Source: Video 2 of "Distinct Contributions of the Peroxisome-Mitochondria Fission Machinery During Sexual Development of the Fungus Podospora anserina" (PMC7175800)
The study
The authors delete the genes FIS1 and DNM1, whose counterparts in yeasts act in mitochondrial and peroxisomal division (Fis1 as a membrane receptor that helps recruit the dynamin-related protein Dnm1), and examine both organelles in vegetative hyphae and through sexual development.

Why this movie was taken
It is part of the description of mitochondria in living hyphae of the FIS1 deletion strain (Δfis1); a separate movie shows wild type. One growing Δfis1 hypha is filmed by live confocal microscopy. Mitochondria are red, labelled by IDH1-mCherry, a mitochondrial enzyme (isocitrate dehydrogenase) tagged at its own chromosomal locus. Top panel: IDH1-mCherry alone. Bottom panel: the same field merged with bright field. The printed clock is in min:sec and runs from 0 to 07:37 over 210 frames, about 2.2 s apart if evenly spaced. Scale bar 5 µm.

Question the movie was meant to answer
What shape and arrangement do mitochondria have in a growing hypha lacking FIS1, and how do they move and change over several minutes?

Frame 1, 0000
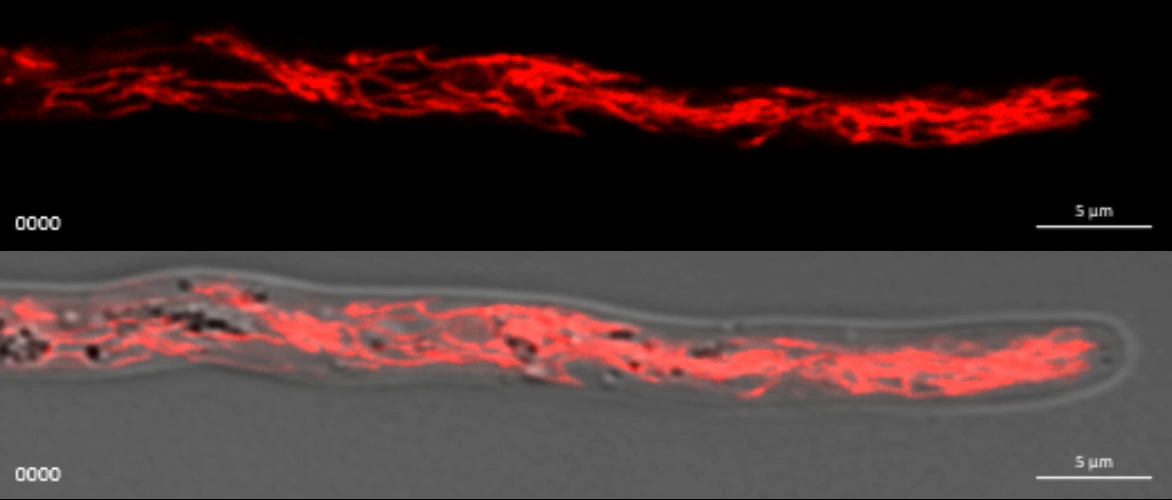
The hypha is a tube that grows only at its tip, where secretory vesicles deliver new membrane and wall material, and its mitochondria must keep extending forward to supply the advancing cytoplasm. In fungi generally, mitochondria are dynamic tubules whose form reflects a balance of fusion and division, while the cytoskeleton and its motors position them. In yeast, Fis1 on the outer membrane helps recruit Dnm1, which assembles into constricting rings. Without Fis1, division should fall and fusion should dominate, giving longer, more connected mitochondria. The movie tests whether this happens in a living hypha, and whether such a network can still move and follow the tip.

At the start, the Δfis1 hypha holds its mitochondria as long, thin tubules running mostly along the cell axis, gathered into a nearly continuous bundle with apparent branches and loops, and IDH1-mCherry shows few isolated short pieces. That fits reduced division, though tubules crossing within the optical depth can mimic junctions, and wild type is not shown here. Wild-type hyphae also pack mitochondria into the first 10 µm (PMC12427119), so the dense apical bundle alone is not a mutant trait. The bundle stops about 1.5 µm behind the rounded apex. A small dark body sits in this clear zone about 1 µm from the apex, probably the Spitzenkörper, the vesicle cluster that directs tip growth. Further back, the tubules are looser and thread between dark granules. These are probably lipid droplets, which in this fungus collect from about 40 µm behind the tip (PMC12427119), just where they are densest here. Growth and movement cannot yet be judged.

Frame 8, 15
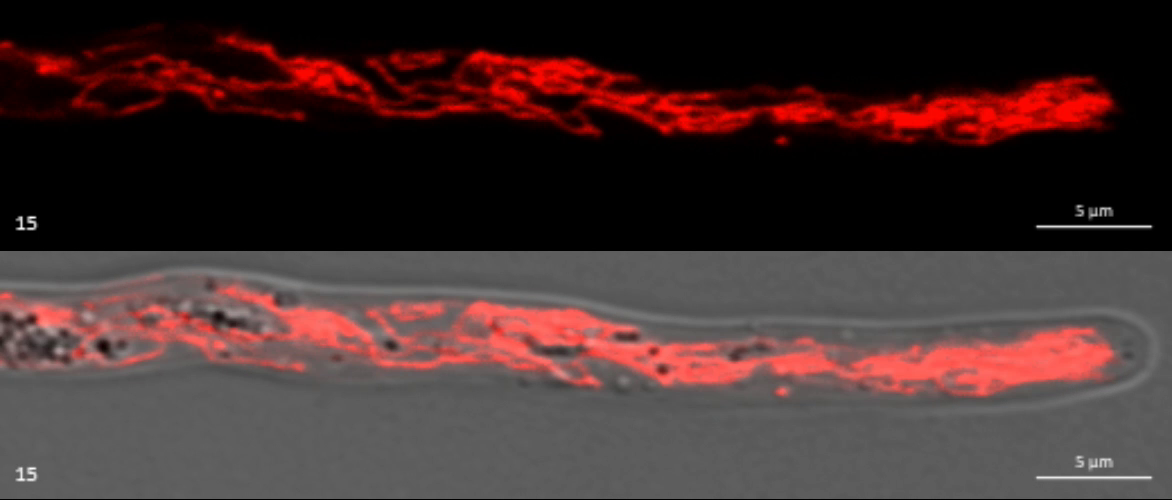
The Δfis1 hypha is growing, and its mitochondrial network keeps up. The apex advances about 1 µm in 15 s, roughly 4 µm/min, and the front of the bundle moves forward by nearly the same amount, so the mitochondria-poor apical zone is preserved. The bend in the wall further back stays put, which argues against stage drift. Many tubules and dark granules behind the tip also move forward by about 1 µm. This shared motion suggests bulk cytoplasmic flow toward the tip, although motors pulling along the cytoskeleton could contribute.

The network also remodels as it travels. Its leading end becomes blunter and denser, a loop opens along its flank, and gaps widen between tubules further back. One protruding tubule end thins at its base and by 15 s appears as a separate dot. That could be residual division without Fis1, but its link may simply have left the focal plane.

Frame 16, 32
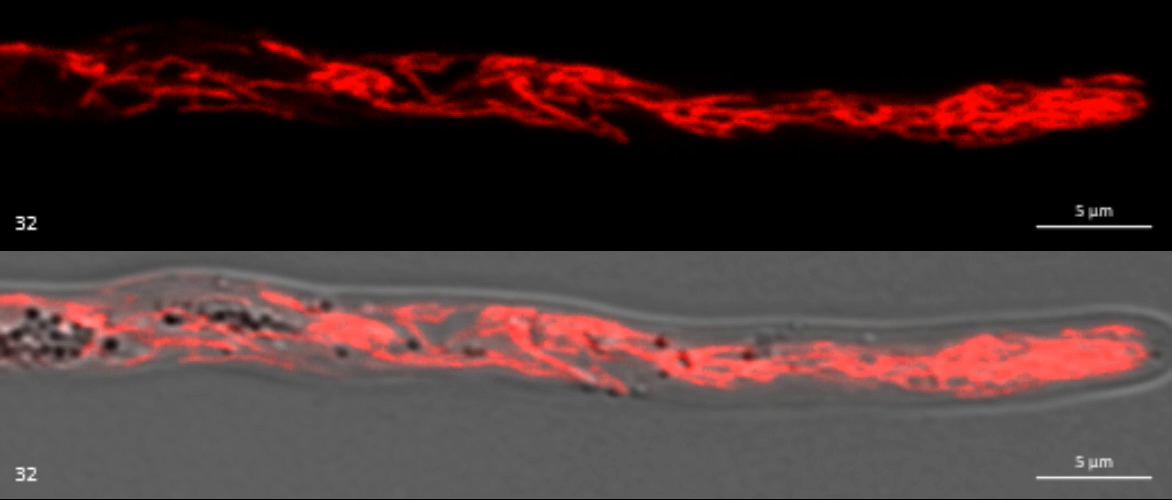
The growing Δfis1 hypha keeps drawing its mitochondrial network forward as a connected whole. The front of the IDH1-mCherry bundle advances about 1.4 µm in 17 s, close to 5 µm/min, as the apex reaches the edge of the field. Tubules 20–35 µm back travel a similar distance, while the bend in the wall stays put. Several dark granules move along, but one far behind the tip hardly shifts, so flow is not uniform and some organelles are probably tethered.

The network rearranges without visibly breaking up. The leading mass becomes more tapered and compact, with a shoulder behind it, and the thin link that trailed it becomes a wider set of parallel strands. Sliding along the cytoskeleton, stretching by flow or fusion could each do this.

The separate dot is gone about 2 s later, which weakens the earlier suggestion of division: its link, or the dot itself, probably moved through the focal plane.

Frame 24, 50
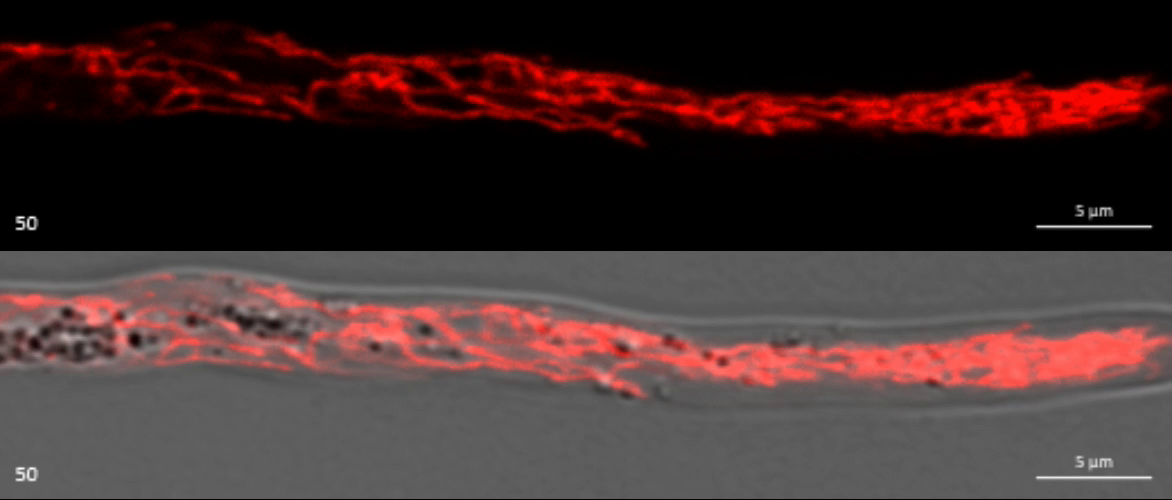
The Δfis1 network is loosening rather than fragmenting, and its leading part briefly falls behind the growing tip and the forward-moving tubules behind it. The apical wall has left the field, but the dark apical body, probably the Spitzenkörper, still moves forward about 0.4 µm between 00:32 and 00:39 before it leaves too, while the dense front of the bundle gains only 0.2 µm. Growth therefore continues as the mitochondria stall, at least for those seconds. Faint tubules then reach ahead of the dense front before slender, brighter ones extend forward by 50 s. Meanwhile a knot of tubules well behind the tip moves about 1 µm forward. The leading mass and the thinner link behind it therefore even out into a more uniform bundle. Unequal motor pulling or local tethering could explain this better than uniform flow, as could granules near the wall that barely move.

The knot also opens: a looped tubule draws out from its rear, while closely packed strands ahead separate around a lens-shaped gap and still meet at both ends. This looks like unbundling, perhaps along cytoskeletal tracks, although new fusion cannot be excluded. No clear division is visible.

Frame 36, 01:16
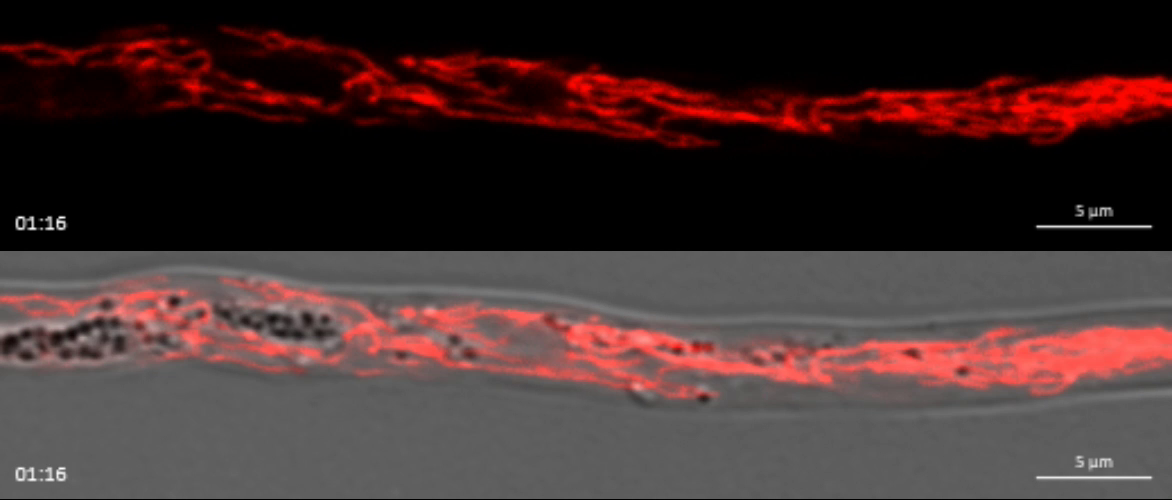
The Δfis1 hypha is again moving its mitochondria forward as a linked network, but its strands travel at different speeds, which points to local pulling or tethering in addition to bulk flow. The dense leading mass ends its pause and reaches the edge of the field by about 54 s. One tubule end near the lower wall advances about 2.5 µm in 13 s, then stalls for roughly 9 s before creeping on. A dark granule stays near this end, so the two may share a track, a tether or the same local flow.

The tubules around the rear granule cluster separate into a cage. The mitochondria-poor space inside is occupied by the granules, which are probably packed lipid droplets that push the tubules aside. The cluster advances about 1 µm, while the junction ahead of it moves about 2 µm. Near the leading mass, a compact lump loosens into strands and a curled loop. A small dot slips rapidly forward beside this mass and is lost near the field edge, too briefly seen to show division. Elsewhere the long tubules rearrange without clear fragmentation.

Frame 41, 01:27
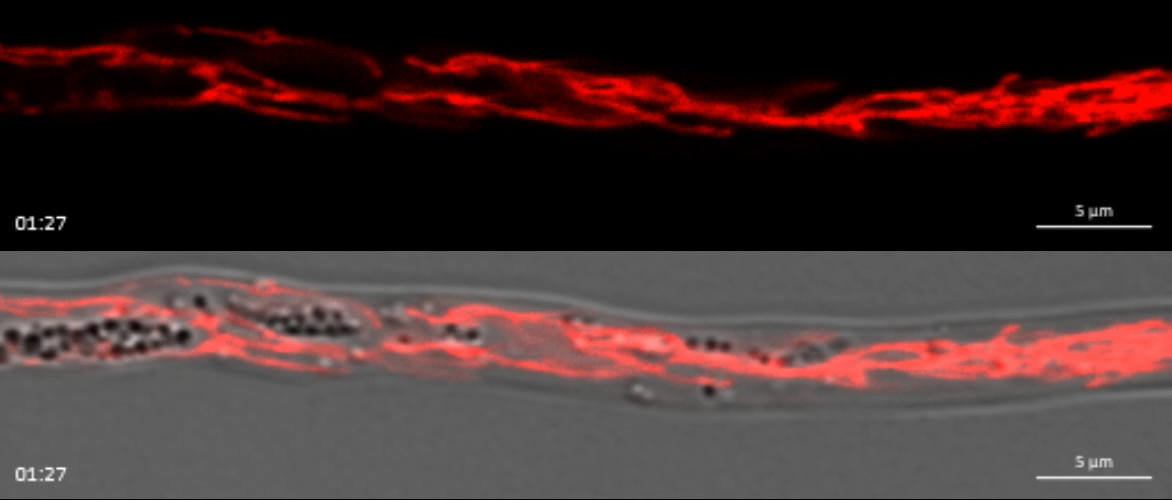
The Δfis1 mitochondria keep sliding forward as strands that tighten in some places and part in others. A small projection at the narrow waist of the bundle advances about 1.5 µm in 11 s, while nearby granules beside the lower wall barely move. The tubule end there creeps ahead and lifts away from its dark granule, which weakens the earlier idea that the two share a track or tether.

The rear granule mass extends forward, and the looser tubules ahead of it draw together into a bright node. If these granules are lipid droplets, as is likely this far behind the tip, their bulk alone would squeeze the mitochondria into the cytoplasm around them. At the front of the cage, the curled junction straightens by about 01:21. Between 01:25 and 01:27, the upper strand's visible contact with the forward bundle is lost and the lower link dims. Tension could have pulled them apart, or residual division could have cut them, but two seconds cannot exclude movement out of focus. Elsewhere the tubules remain long, without widespread fragmentation.

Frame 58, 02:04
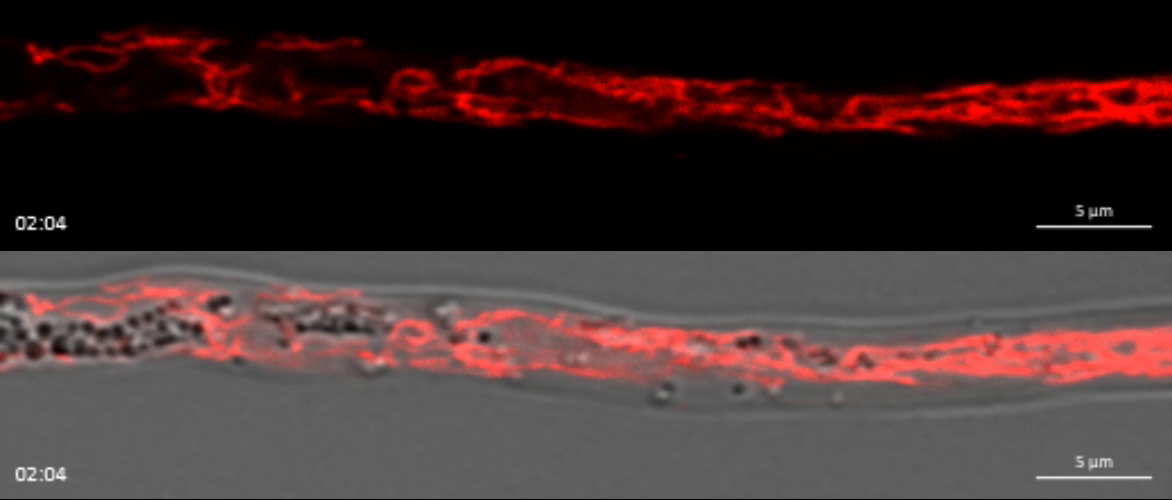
The Δfis1 hypha's forward transport slows, and its mitochondria go slack without fragmenting. Most granules and the cage junction now advance only about 0.5-1.3 µm in 37 s, against roughly 1.4 µm in 17 s earlier. The straight tubules buckle into waves between 01:34 and 01:40, as expected if pulling by flow or motors has eased. Laser stress could contribute, and with the apex out of view, slower tip growth cannot be confirmed.

As tension falls, the tight cord at the bundle's waist spreads into a broader mesh, suggesting that it was several tubules pressed together. Ahead, the strands look straighter again by 02:04, separated by small mitochondria-free spaces. Beside the rear granules, a wavy tubule visibly joins the cage to the forward bundle by 01:51, so the apparent break at 01:27 was probably not lasting division, though refusion is possible. This link looks beaded by 01:58 and patchy by 02:04, while a tubule ahead coils into a loop; fission and focus remain indistinguishable there.

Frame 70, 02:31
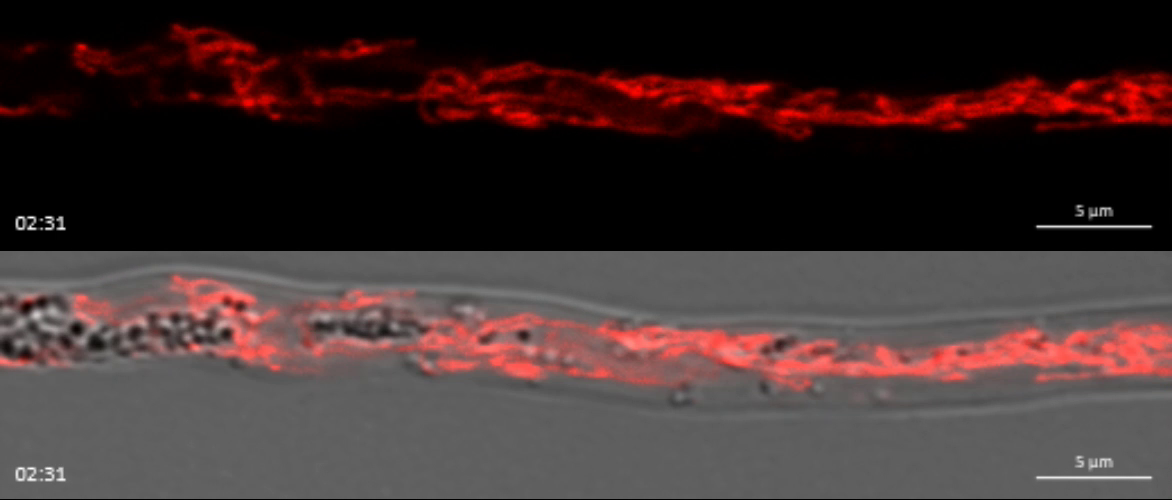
The Δfis1 hypha partly recovers its forward transport, and its slack network is stretched again without breaking up. The rear granule clusters, the cage junction and the curled tubule each advance about 1.3-1.6 µm in 27 s, near 3 µm/min, faster than in the previous interval but slower than at the start. The rear edge of the forward bundle moves less, so the curled tubule catches up and lies against it; contact alone does not show fusion.

The patchy link behind the curl reappears as a thin, straight tubule by 02:22-02:26, so lasting division there now looks unlikely. At the front, tubules bunch into a rounded clump by 02:09, perhaps because strands behind outpace those ahead. The clump then creeps forward and draws out into longer strands, while a tubule end beside it hardly moves, suggesting local tethering. Further back, the waist's mesh narrows into a cord again, consistent with restored tension from flow or motors.

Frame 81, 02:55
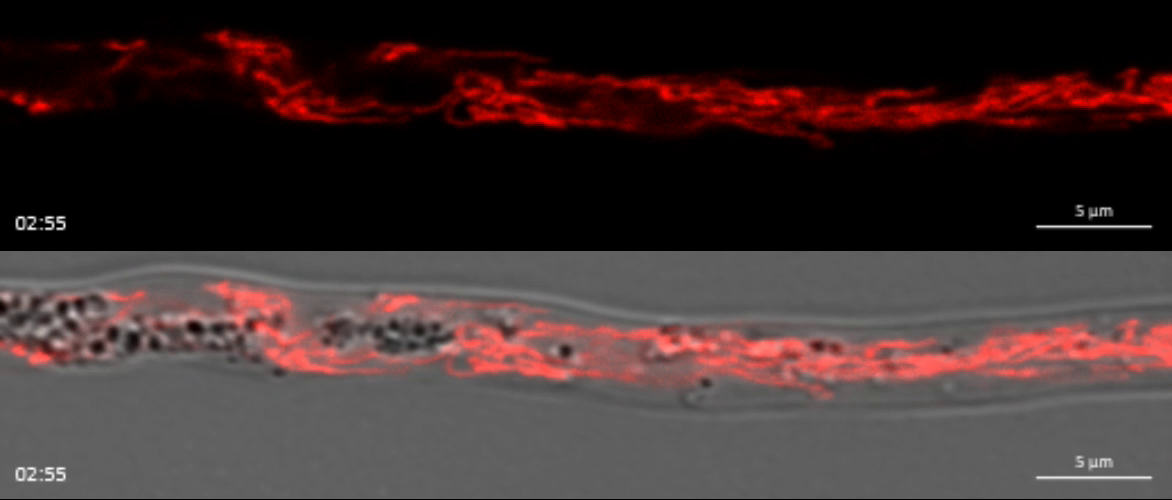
The Δfis1 hypha keeps transporting its mitochondria forward at the recovered pace, and the network stretches into longer strands rather than breaking. The cage junction advances about 1.5 µm in 24 s, between 3 and 4 µm/min, while the curled tubule ahead moves about 1 µm. The granule cluster between them spreads out as its rear group lags, so transport is still uneven.

As the junction advances, its tubules straighten into parallel strands beneath this cluster. By 02:50-02:55 one clearly bends up to the curl, so cage and forward bundle still appear linked. Above the cluster, IDH1-mCherry marks what looks like a short, compact piece at 02:42, but by 02:55 a long, thin tubule runs forward from it. The rest was probably out of focus, a caution against reading short pieces as division products.

The waist remains drawn into long strands, and one free tubule end extends forward and toward the lower wall, perhaps pulled along a separate track. No clear fission is visible.

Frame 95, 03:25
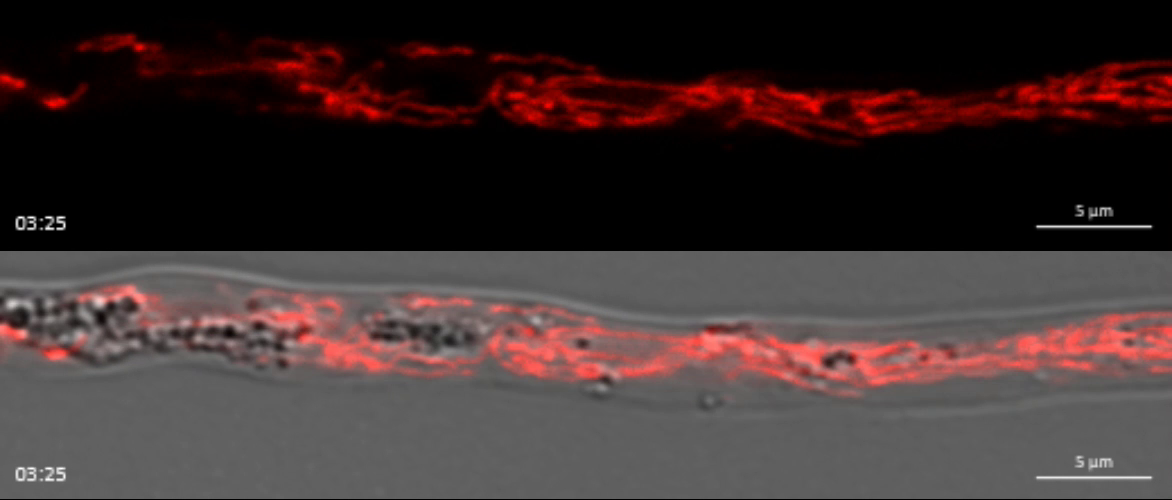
The Δfis1 hypha transports its rear mitochondria faster than those ahead, so its linked network shortens locally and bows instead of breaking. The cage junction advances about 2 µm in 30 s, near 4-4.5 µm/min, while the curl ahead moves about 1.5 µm. The lagging rear granules have rejoined the main cluster by about 03:06. As the junction gains on the curl, the strands beneath this cluster turn from nearly straight to wavy by 03:25, as expected if tension between them eases. One strand still reaches the curl throughout, strengthening the case for a continuous link; the other keeps a free end.

The forward bundle's rear rounds up into a basket of parallel tubules around a lens-shaped, mitochondria-poor space, then converges ahead. A vacuole could push them apart, or strands may be compressed against slower ones in front. The looped tubule above the granules lengthens again, and the leading clump loosens into parallel strands. Granules beside the lower wall barely move, so local anchoring persists. No clear fission is visible.

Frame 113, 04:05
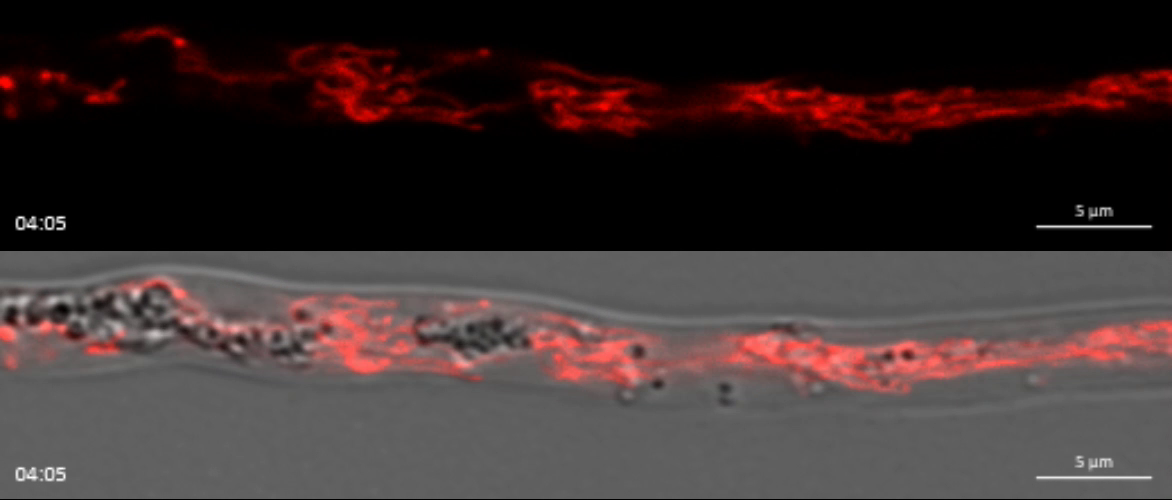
The Δfis1 hypha keeps its mitochondria moving forward, but the tubules now gather into separate clumps. The rear granules, the cage junction and the curl each advance roughly 1.5-2 µm in 40 s, about 3 µm/min, so the junction no longer gains clearly on the curl as it did before.

The basket's tubules bunch at its rear, and its long strands fade from sharp focus between 03:45 and 03:58, leaving a dim bridge to the node ahead. The curl and that node stay about equally far apart, so stretching is an unlikely cause. Recoil, lateral shift around a vacuole or movement out of focus fits better, and the residual haze argues against calling this fission. The strand from the cage to the curl also fades, making that link less certain.

The tubule beside the rearmost granules moves forward, followed by spotty pieces entering the field. These could be fragments, or beaded tubules seen in section. The other clumps still consist mostly of tangled tubules.

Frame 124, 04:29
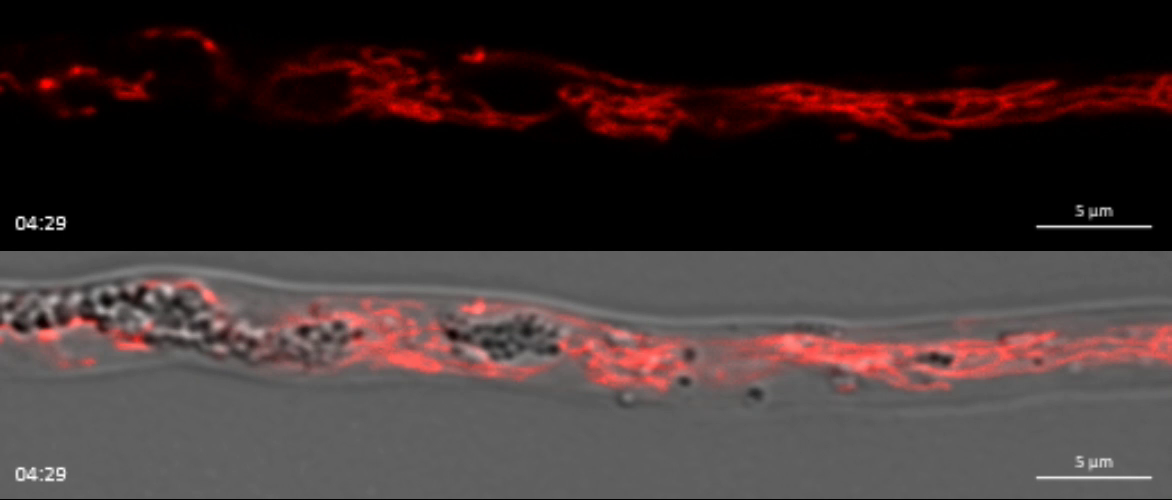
The Δfis1 hypha keeps moving its mitochondria forward, fastest toward the tip, and the links that seemed to weaken around 04:00 are visible again. The cage junction, the granule cluster ahead of it and the former curl all advance about 1.2-1.5 µm in 24 s, mostly 3-4 µm/min. Between 04:05 and 04:18, however, a dense clump near the front of the view runs ahead by about 2 µm, some 9 µm/min, and the bundle behind it draws out into long, parallel strands. Such unequal speeds suggest local pulling in addition to shared flow. One granule by the lower wall stays put while its neighbour travels.

Beneath the cluster, the strand's free end draws up beside its neighbour after 04:20, and by 04:29 they look like one tubule curving up to the former curl. Fusion could do this, but so could overlap. An upper strand completes the ring around the granules, and the dim bridge ahead resolves into thin tubules, favouring focus over fission there.

A second ring opens around the granules behind the junction, as expected if packed lipid droplets displace tubules. The strand linking it to the rear upper tubule fades after 04:18; division or defocus could explain this. The rearmost pieces stay spotty, so local fragmentation remains possible.

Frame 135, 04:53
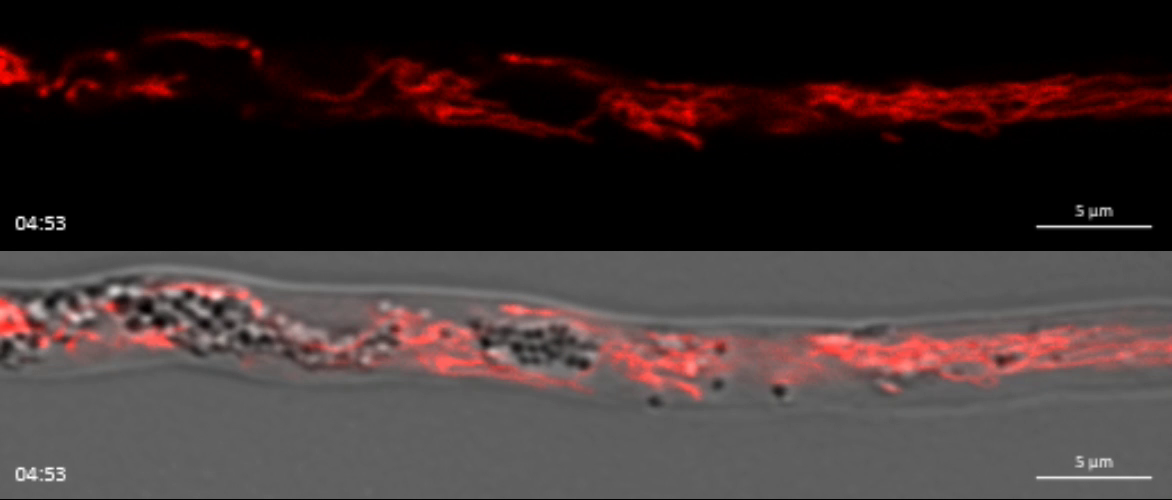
The Δfis1 hypha still carries its mitochondria forward, and links that looked cut return, favouring continuity over fission. The granule cluster, cage junction and former curl advance about 1.3-1.5 µm in 24 s, while the rear upper tubule moves nearly 2 µm. The strand joining this tubule to the junction reappears by 04:33 and turns S-shaped, as expected if the gap is closing and tension easing; it is faint at its rear end by 04:53. The ring around the rear granules collapses as they string out.

Beneath the cluster, the lower strand ends in a fork, one branch rising to the former curl and one tip free. This weakens my suggestion of end-to-end fusion; overlap or a side branch fits better.

The forward bundle closes its lens-shaped gap and packs into parallel strands. A granule within it travels almost 3 µm, perhaps motor-driven, and the lower-wall granule that had stayed put now moves too, so its anchoring was temporary. A dense clump follows the spotty pieces at the rear, so fragmentation there does not appear widespread.

